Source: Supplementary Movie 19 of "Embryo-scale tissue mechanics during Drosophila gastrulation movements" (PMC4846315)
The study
The authors image whole living Drosophila embryos during early gastrulation, when the ventral mesoderm folds inwards, and combine this with laser manipulation, mutants and a computational model to ask how ventral, lateral and dorsal cell populations behave mechanically.

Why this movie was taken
It is one of the laser dissection experiments used to compare cortical tension between regions of the embryo; this one is on the ventral side, and a companion movie shows the lateral side. A femtosecond-pulsed infrared laser (950 nm, one exposure cycle over a drawn region) is used to cut the apical actomyosin meshwork, on a confocal microscope with a 63x water objective. Single panel, greyscale, showing the F-actin meshwork; the marker is most likely MoeABD::GFP, the F-actin reporter listed in the methods. The text cites the movie with the measurements at the onset of gastrulation (stage 6). 11 frames. The frame interval, the scale bar length and the embryo's orientation are not stated.

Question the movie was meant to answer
How does the apical F-actin meshwork on the ventral side respond to a laser cut, if at all, and with what speed, extent and duration?

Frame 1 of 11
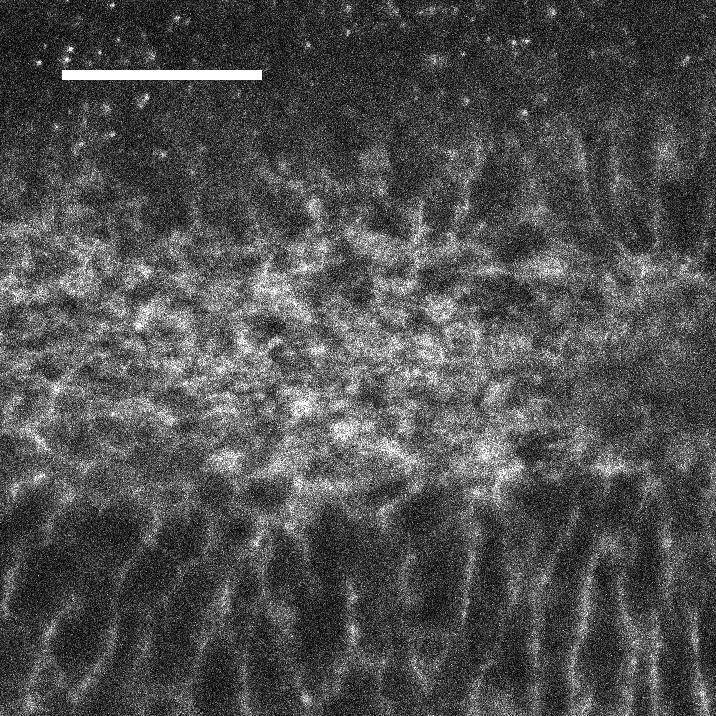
The ventral mesoderm is in the middle of apical constriction, the step that prepares it to fold inward. Each prospective mesoderm cell carries a mesh of F-actin and myosin II under its outer surface. From other work, Twist and Snail activate Rho signalling here, myosin pulls the mesh inward in pulses, and adherens junctions link neighbouring meshes into a sheet under tension, greatest along the embryo's long axis.

The F-actin reporter, probably MoeABD::GFP, shows this state: a broad band of dense, patchy apical actin in which single cell outlines are hard to make out, as expected when small apices are packed with medial actin. The flanking cells have little apical actin, and their outlines are drawn out toward the band, which suggests that the constricting cells are stretching them. The band therefore probably follows the ventral midline, although the orientation is not stated.

The laser will sever this mesh. If it is under tension, the cut edges should spring apart, with an initial speed set by tension relative to friction and viscosity; a slack mesh would barely open. No gap is distinguishable yet: the small dark patches within the band resemble ordinary actin-poor spaces, so the mesh appears intact and this frame serves as the baseline.

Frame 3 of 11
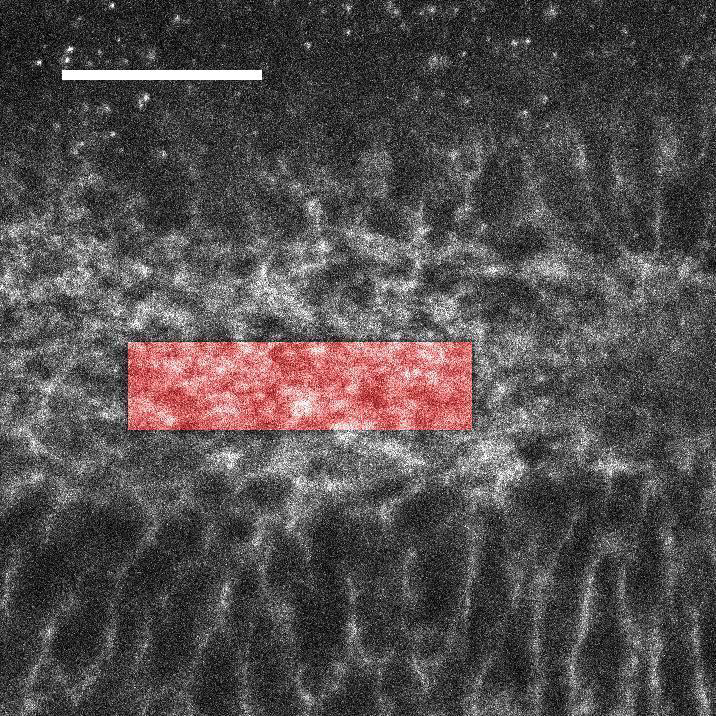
The ventral mesh has very probably been cut already, and the mesoderm cells beside the cut are recoiling along the band. The authors mark the target, a strip inside the constricting band with its long side running along it. The actin shown inside the strip repeats the pre-cut image, so it cannot tell us whether the mesh there survives. Around the strip the tissue is newly imaged: actin just outside all four borders has dimmed, most clearly at the short ends, and actin farther beyond the two ends has moved apart, by about two hundredths of the strip's length at one end and one hundredth at the other. Whole-embryo drift would carry both ends the same way.

The long edges show no measurable opening, and the flanking cells' outlines stay drawn out. A long slit under equal tension would open mainly across its width, so this first recoil suggests a stronger pull along the band, as reported for the mesoderm along the embryo axis (PMC9187723). Only one distinct image precedes the marking, so slow stretching before the cut cannot be excluded, and finer actin changes probably reflect ordinary turnover and pulsing.

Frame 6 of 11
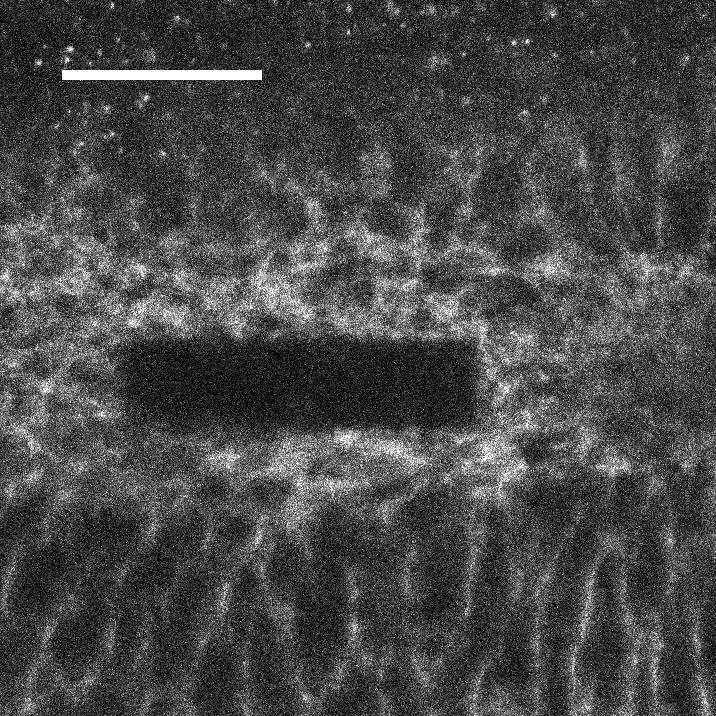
The mesoderm cells are now seen to lack detectable F-actin signal throughout the targeted strip, including the place of the former central clump, and the surrounding mesh goes on retracting along the band. Actin beyond each short end has moved outward by a further eight thousandths or so of the strip's length, in opposite directions, and at one end the dark region reaches past the drawn strip with a ragged border. Bleaching of the reporter would also darken the exposed area, but it would not pull neighbouring actin apart, so at least part of the load-bearing mesh has been severed.

Actin along the long edges has separated by much less, together about five thousandths of the strip's length, and the flanking cells remain drawn out, so tension across the band has relaxed little. The extra lengthwise separation is smaller than in the preceding interval, which would fit a recoil that starts fast and slows against drag, although unequal time steps could give the same pattern.

In other work, infrared cuts in this tissue sever the actomyosin network and leave the cell membranes preserved (PMC9187723); without a membrane marker, that cannot be checked here.

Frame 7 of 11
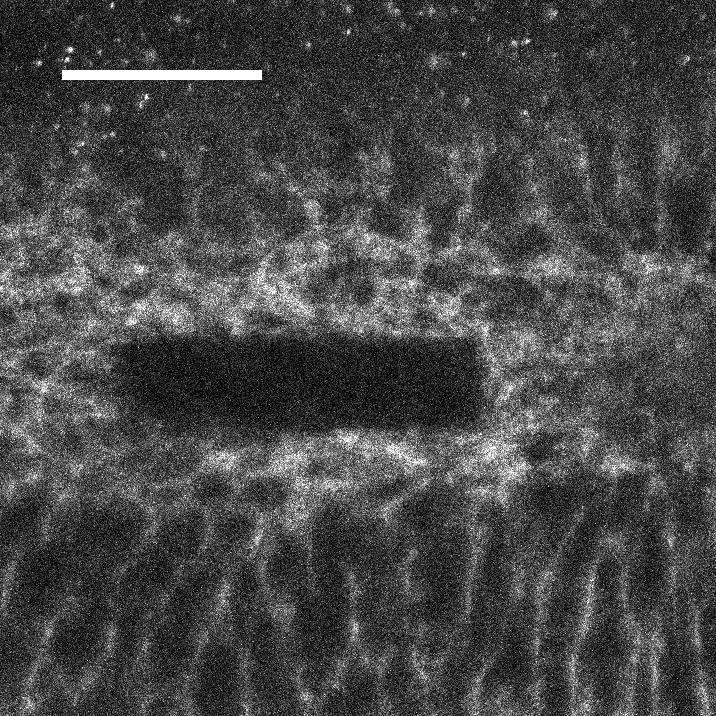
The ventral mesh keeps retracting along the band, with both short ends taking part. Actin beyond each end moves outward by a little under a hundredth of the strip's length, in opposite directions and well above the residual motion of the rest of the embryo. The end that was straight has a softer border, and the ragged end reaches a little farther out. Actin along the long edges separates much less, by about four thousandths of the strip's length in total, so the stronger pull along the presumed embryo axis remains the simplest reading.

The lengthwise movement is slightly smaller than in the interval before. A severed mesh behaves this way when the remaining tension works against viscous drag and is gradually taken up by uncut neighbours. The initial recoil speed, which other workers take as the measure of prior tension (PMC10366990), cannot be read without a frame interval.

The strip shows no clear reporter recovery, so the mesh has not visibly reassembled. The flanking cells remain drawn out.

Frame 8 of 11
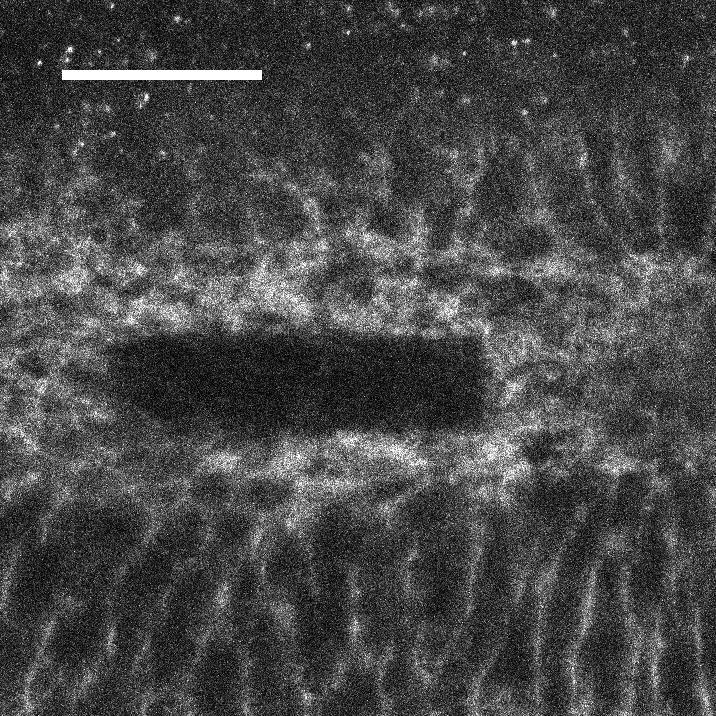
The ventral mesh continues to retract along the band at nearly the same pace. Actin beyond each short end moves outward by a little under a hundredth of the strip's length, with the bright clump right beside the straight end moving about one hundredth, and the opposite, ragged end extends too. Opposite movements argue against whole-embryo drift, and bleaching would not displace neighbouring actin, so at least some load-bearing mesh was severed.

Actin beside the long edges again moves outward much less, by about four thousandths of the strip's length for both edges together. A long slit would normally open mostly across its width if tension were equal in all directions, so the pattern suggests stronger tension along the presumed embryo axis. It could also arise if the mesh is softer along the band or if the flanks resist transverse opening. The flanking cells stay drawn out, consistent with little transverse release. The dark strip shows no clear reporter recovery, so the mesh has not visibly reassembled.

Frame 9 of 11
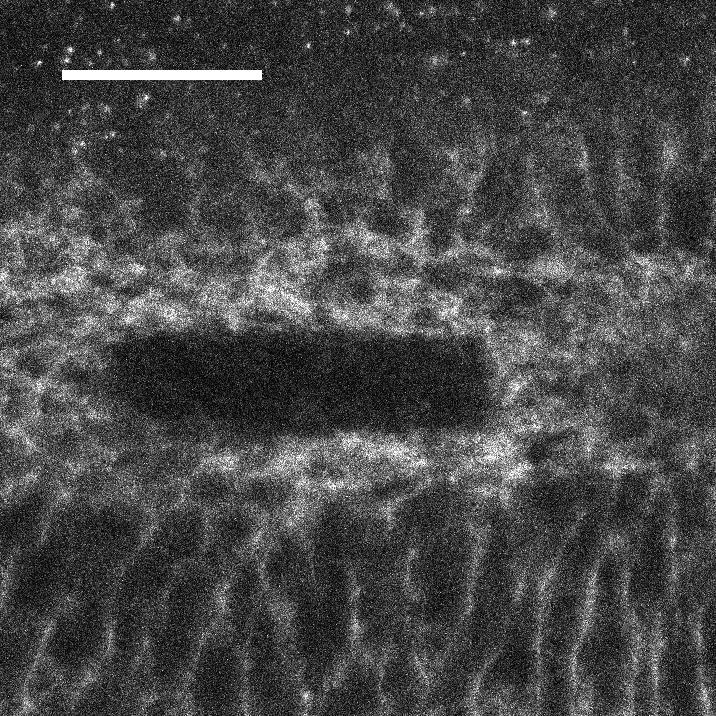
The ventral mesh is still retracting, though more slowly than before. Actin beyond both short ends moves outward by about half a hundredth of the strip's length at each end, roughly a third less than in the preceding interval, and the borders shift the same way, the straight one looking slightly more rounded. The long edges also part slightly, at about their earlier pace. There is no late burst of opening.

Slowing of this kind fits a severed mesh whose remaining tension is increasingly balanced by its uncut surroundings and by drag. The movement has not stopped, so no balance has been reached. A shallow or incomplete cut could also limit how far the gap opens.

The strip shows no new filamentous texture and its rim no actin enrichment, so neither mesh reassembly nor a contractile repair ring is evident. The flanking cells stay drawn out, and nearby actin patches change subtly in shape, probably through ordinary turnover.

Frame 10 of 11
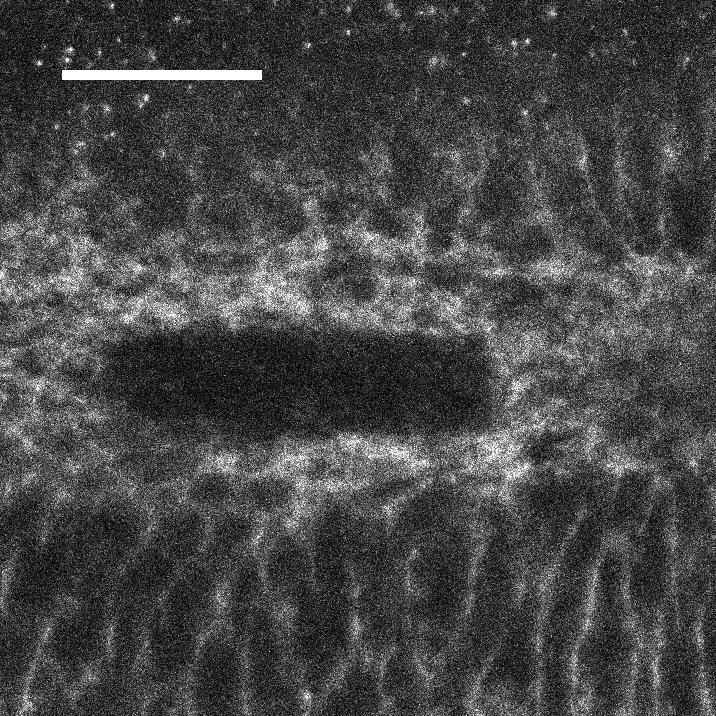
The ventral mesh has not settled: the cut keeps widening in both directions. Actin beyond the two short ends moves outward by about half a hundredth of the strip's length at each end, no slower than in the preceding interval, and the long edges part by about half as much in total as the ends do. The opening is therefore less one-sided than it was just after the cut, as if the lengthwise pull were being used up while the transverse release continues; the difference is small and needs more cuts to trust.

The uncut mesh and cell junctions around the strip probably take up a growing share of the load, while drag sets the slow pace. The strip's interior has become very slightly less dark over the images since the cut, a trace next to what was lost. Because the surrounding tissue is fading slightly, this is probably early reporter exchange or sparse new actin, but it has no filamentous texture and does not amount to a rebuilt mesh.

The rim shows no actin build-up or inward movement, so the cells are not closing the gap. The flanking cells remain drawn out, so the cut has not visibly relaxed the wider tissue.

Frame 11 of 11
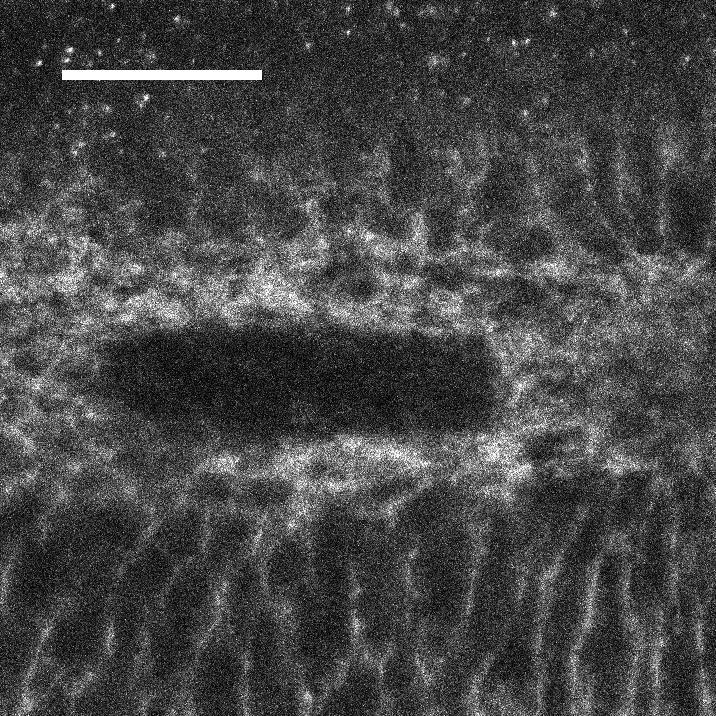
The ventral mesh is still opening when the movie ends. Actin beyond both short ends again moves outward by about half a hundredth of the strip's length at each end, the straight border is more bowed outward, and the long edges part slightly. The interior lightens by only a trace and gains no filaments. No actin-rich rim or closure appears, and the flanking cells remain drawn out.

Overall, the mesoderm cells lost their actin signal across the strip and the surrounding mesh recoiled, mainly along the band. From the pre-cut image to the end, actin beyond the two ends moved apart by about a tenth of the strip's length, nearly half of it by the first clear view of the gap, and then at a slowing rate that did not reach zero. Actin along the long edges separated by roughly a quarter as much. Outward movement fades with distance but is still present about half a strip length beyond an end, so the release spread along the band. This fits a severed mesh under anisotropic tension, relaxing against drag and uncut neighbours; a partial cut remains possible. Without a frame interval, speed cannot be given, and duration is only bounded below.

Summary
The ventral mesoderm enters the movie (frame 1) with a dense, patchy apical F-actin mesh, while flanking cells are drawn out toward it. From other work, myosin contracts this mesh and adherens junctions pass the force between cells, building tension greatest along the embryo axis (PMC9187723).

The cut had very probably been made by frame 3: the marked strip there shows the pre-cut image, but actin around it has already dimmed at the borders and moved apart beyond both ends. From frame 6 the strip is seen without F-actin signal. Actin beyond the two ends separates by about 3% of the strip's length by frame 3, a further 1.6% by frame 6, then 1.4% per frame falling to about 0.9% by frame 11. Between frames 6 and 11 each short end of the gap moves outward by roughly a twentieth of the strip's length, and the long edges together separate by a little more than a third of the combined movement of the ends.

The gap acquires no actin rim and lightens only by a trace, and flanking cells stay drawn out. A slowing opening fits release of tension against drag and uncut neighbours. Frames 1 and 2 are the same image, as are 3 to 5, so frame number is not a steady clock.

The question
Partly answered. The mesh responds, first visibly in frame 3, with the largest step between frames 1 and 3 and a slowing opening that is still under way in frame 11. From the pre-cut image, actin beyond the ends separates by about a tenth of the strip's length, and actin along the long edges by roughly a quarter as much. By frame 11 the gap is about a tenth longer than in frame 6 and about a seventh wider, because it was narrow to start with. Opposite movement at the two ends supports mechanical release over bleaching alone, although partial cutting remains possible and pre-cut motion was not recorded. Without a frame interval or scale length, speed is unknown and duration is only bounded below. In the companion lateral movie, a strip of the same drawn size opens mainly across its width by the first image after the cut, hardly along its length, and the gap then narrows and refills partly. The pattern differs clearly, but orientation and intervals are unstated, so tension cannot be ranked from the two movies alone.

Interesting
First, the ventral mesh opens more along the band, although a long cut under equal tension should open mostly across its width, as the lateral one does. Mesoderm tension may be strongly anisotropic. Fairly sure of the pattern, less of the cause; matched cuts in both orientations, or circular cuts, would test it.

Second, the ventral gap shows no clear regrowth by frame 11, whereas the lateral gap begins to refill within its few images. The ventral mesh may be held open by continuing pull, or simply be imaged for less time. In other work, ventral actomyosin does recover after infrared cuts, with membranes preserved (PMC9187723). Sure of the difference, unsure of the reason; longer imaging with membrane and myosin markers, plus a bleach-only control, would separate these.

Third, a few actin-poor pockets within and at the edge of the band persist from frame 1 to frame 11, despite nearby cutting. They may be mesoderm cells that constrict less and are stretched by neighbours, or apices lying out of focus. Low confidence; three-dimensional imaging with membrane and myosin markers would tell.

